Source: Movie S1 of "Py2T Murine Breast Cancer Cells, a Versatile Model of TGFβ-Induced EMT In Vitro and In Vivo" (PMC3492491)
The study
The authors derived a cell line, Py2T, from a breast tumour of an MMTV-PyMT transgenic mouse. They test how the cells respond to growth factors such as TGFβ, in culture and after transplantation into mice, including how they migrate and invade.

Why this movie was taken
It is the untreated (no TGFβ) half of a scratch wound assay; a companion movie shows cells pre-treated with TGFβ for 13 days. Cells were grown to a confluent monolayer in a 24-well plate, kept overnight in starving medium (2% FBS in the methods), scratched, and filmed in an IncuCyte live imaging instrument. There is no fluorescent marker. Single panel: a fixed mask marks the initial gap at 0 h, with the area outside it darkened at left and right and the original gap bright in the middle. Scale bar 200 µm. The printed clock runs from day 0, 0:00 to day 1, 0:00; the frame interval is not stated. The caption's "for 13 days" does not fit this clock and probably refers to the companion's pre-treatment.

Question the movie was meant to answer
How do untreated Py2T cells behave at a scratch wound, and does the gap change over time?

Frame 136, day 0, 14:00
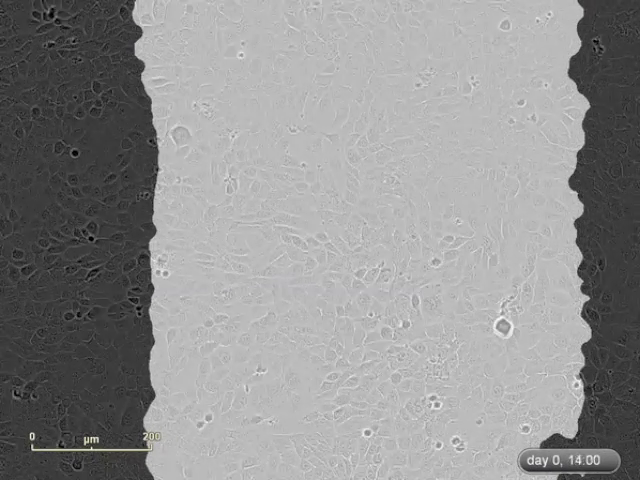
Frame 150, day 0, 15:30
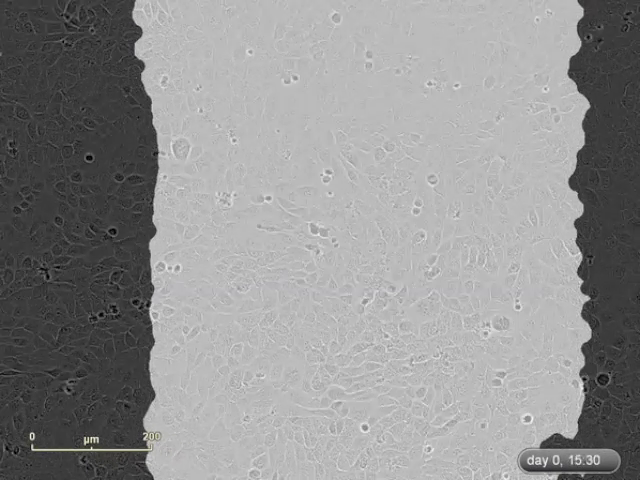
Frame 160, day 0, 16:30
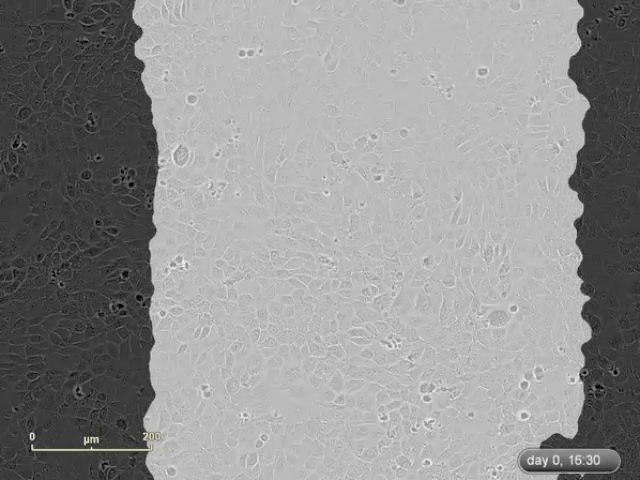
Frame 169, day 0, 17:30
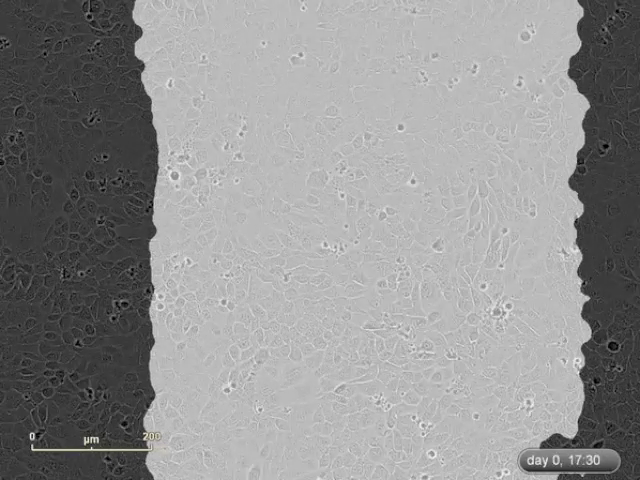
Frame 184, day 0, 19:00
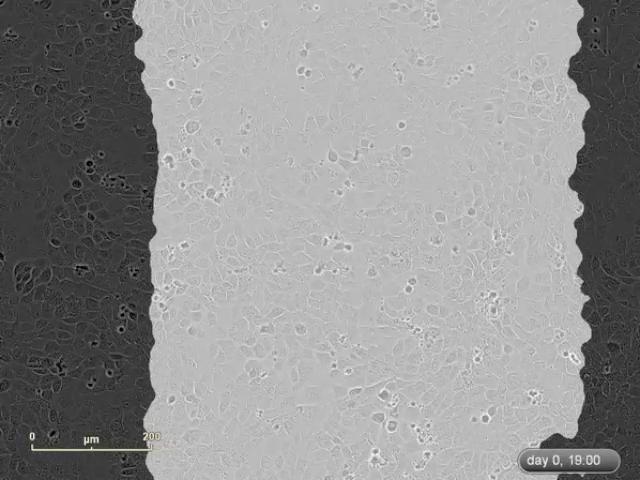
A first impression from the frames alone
Outsized cells repeatedly end in fragmentation, suggesting size-selective (possibly polyploid) cell loss. Seen: the very large flat cell rounds, re-spreads without visible daughters and fragments (13:00-19:00). A second large oval cell just inside the opposite original edge fragments by 17:00. Large cells are later replaced by refractile bodies or a dense clump at 20:00, 22:00 and 23:00. The notes treat these one by one; together they suggest that the largest cells are over-represented among deaths. Known: tetraploid or polyploid cells often arrest or die after failed mitosis. Inference: closure or low serum may expose a polyploid fraction of this tumour line to mitotic failure or removal. Alternatives: large cells are easier to follow, or cells swell or spread before dying.

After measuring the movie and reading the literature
Three giant tumour cells die during wound closure
In one untreated mouse breast tumour sheet closing a scratch, 3 of 3 cells with clearly giant nuclei broke up within a day, one of them after about two hours of rounding that gave no daughters, but without a matched death rate for ordinary cells this cannot show that size decides who dies.

What is missing comes first: there is no death rate for ordinary cells followed blind to size, no DNA or death marker, and no unwounded control. Size-selective loss, polyploidy and any role of the wound are therefore untested.

A scratch in a sheet of untreated Py2T breast tumour cells closes by about 12 h. The first reader saw outsized cells ending in fragments and suggested that the largest cells are removed selectively. The movie has 49 different images, one per half hour.

What is seen: 3 of 3 cells with clearly giant nuclei break up. By eye their nuclei are about 15-22 px wide, against 9-12 px in neighbours. All three were giant long before: A from 5 h, B from about 4 h behind the left edge, C from 5 h. Late swelling does not explain their size.

Their ends differ. A rounds at 12.5 h, turns ragged from 14 h, partly re-spreads at 15.5-16.5 h without daughters and fragments at 17-17.5 h. Its sphere is 30 um wide; other cells reach at most 19 um. It is 1 of 22 linked rounded objects detected in three or more consecutive images. A failed, prolonged mitosis fits best, but a rounding death remains possible. B becomes domed and bright-edged, never a full sphere, and fragments by 17 h. C stays flat until 19.5 h; at 20 h a clump lies in its place, to which a small cell that had just divided beside it may contribute. So mitotic failure is visible in only 1 of 3.

What speaks against selection: death rises everywhere, with refractile clusters going from 8 at 10 h to 58 at 24 h, a rough proxy. A fourth, moderately enlarged cell is lost from view after 20 h, other large nuclei were not followed, and the detector is not a census. The 22:00 and 23:00 sites could not be linked to a giant cell. None of the other three movies repeats it: no comparable giant in S2, and S3 and S4 are not properly testable.

In the source paper no passage on giant cells came up; Figure 4B, the only figure of this assay, shows the 18 h bright bodies without comment. The nearest opened paper shows A's sequence in tetraploid cells under drug. Undrugged tetraploids there divide normally, and elsewhere rarely die. Spontaneous giant cells in breast cancer cultures are known.

Verdict: three real deaths of giant cells in one well, a small new example of a known kind. A DNA marker and size-blind tracking would decide the rest.

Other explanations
1. Giants are easier to follow and death is size-independent (about 0.4). For: death rises across the field; no matched risk; M lost. Against: 3 of 3 clear giants, traced forward, died.
2. Cells swell or spread before dying (about 0.03 for A and C, 0.07 for B). Against: giant nuclei 7-15 h earlier. For: B changes shape and edge brightness for about 5 h before death.
3. A is dying by rounding, not mitosis (about 0.3). For: ragged with shed material from 14 h. Against: smooth sphere first, partial re-spreading later.
4. Cell-in-cell structure or cell fusion (about 0.1). For: curved internal contours in B, 12-15 h. Not resolvable.
5. Wounding or low serum is the cause (about 0.1, untested). S2, also wounded and in 2% FBS but TGFb-treated, shows no comparable giant cell, so it says nothing either way.
6. Decoding or focus artefact (below 0.02): the cells persist across many distinct images.

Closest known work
Nearest opened: PMC10257419. Tetraploid HAP1 cells under a CENP-E inhibitor arrest long in mitosis, die there or slip, and 63% of those that exit die in the next cycle. Same: the sequence seen in cell A. Differs: drug-induced, labelled human cells; without drug tetraploids divide in about 30 min, which goes against a general rule of polyploid loss.
PMC3208627 (opened): cytochalasin-made tetraploid MEFs die rarely (1.8-3.7%) and N/TERT-1 not at all; goes against the reading. Differs: 4N, non-tumour.
PMC10739852 (opened): untreated breast cancer cultures contain polyploid giant cells (nucleus above 32 um diameter) that resist docetaxel. Same: spontaneous giant cells. Differs: no spontaneous size-linked death in the passages read. By-eye width would put A near or above that threshold, B and C below it.
PMC6274067, PMC5711930: search abstracts only, fates after drug-induced slippage.
Left as new: only three undrugged examples in Py2T; no matching report in searches.

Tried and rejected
A first dark-core threshold gave an empty result and the script stopped; a lower one detected A as expected. Dark-speck counts (29 to 729) include cell texture and were not used as deaths. The giant-nucleus detector recovered A, B and C, drifted 8 px off C at 13 h, missed C at 18 h and returned many edges and ordinary cells, so it is not a census. Of eight candidates at 10 h only C was a clear giant; most others could not be followed. Other large-looking nuclei (for example near x 182, y 128 at 4.0 h, and x 113, y 382 at 22 h) were not followed. A significance test was dropped for lack of a matched risk. The idea that C survived was rejected at the 20.0 h image. The call limit was reached, so no further test was run for this revision.

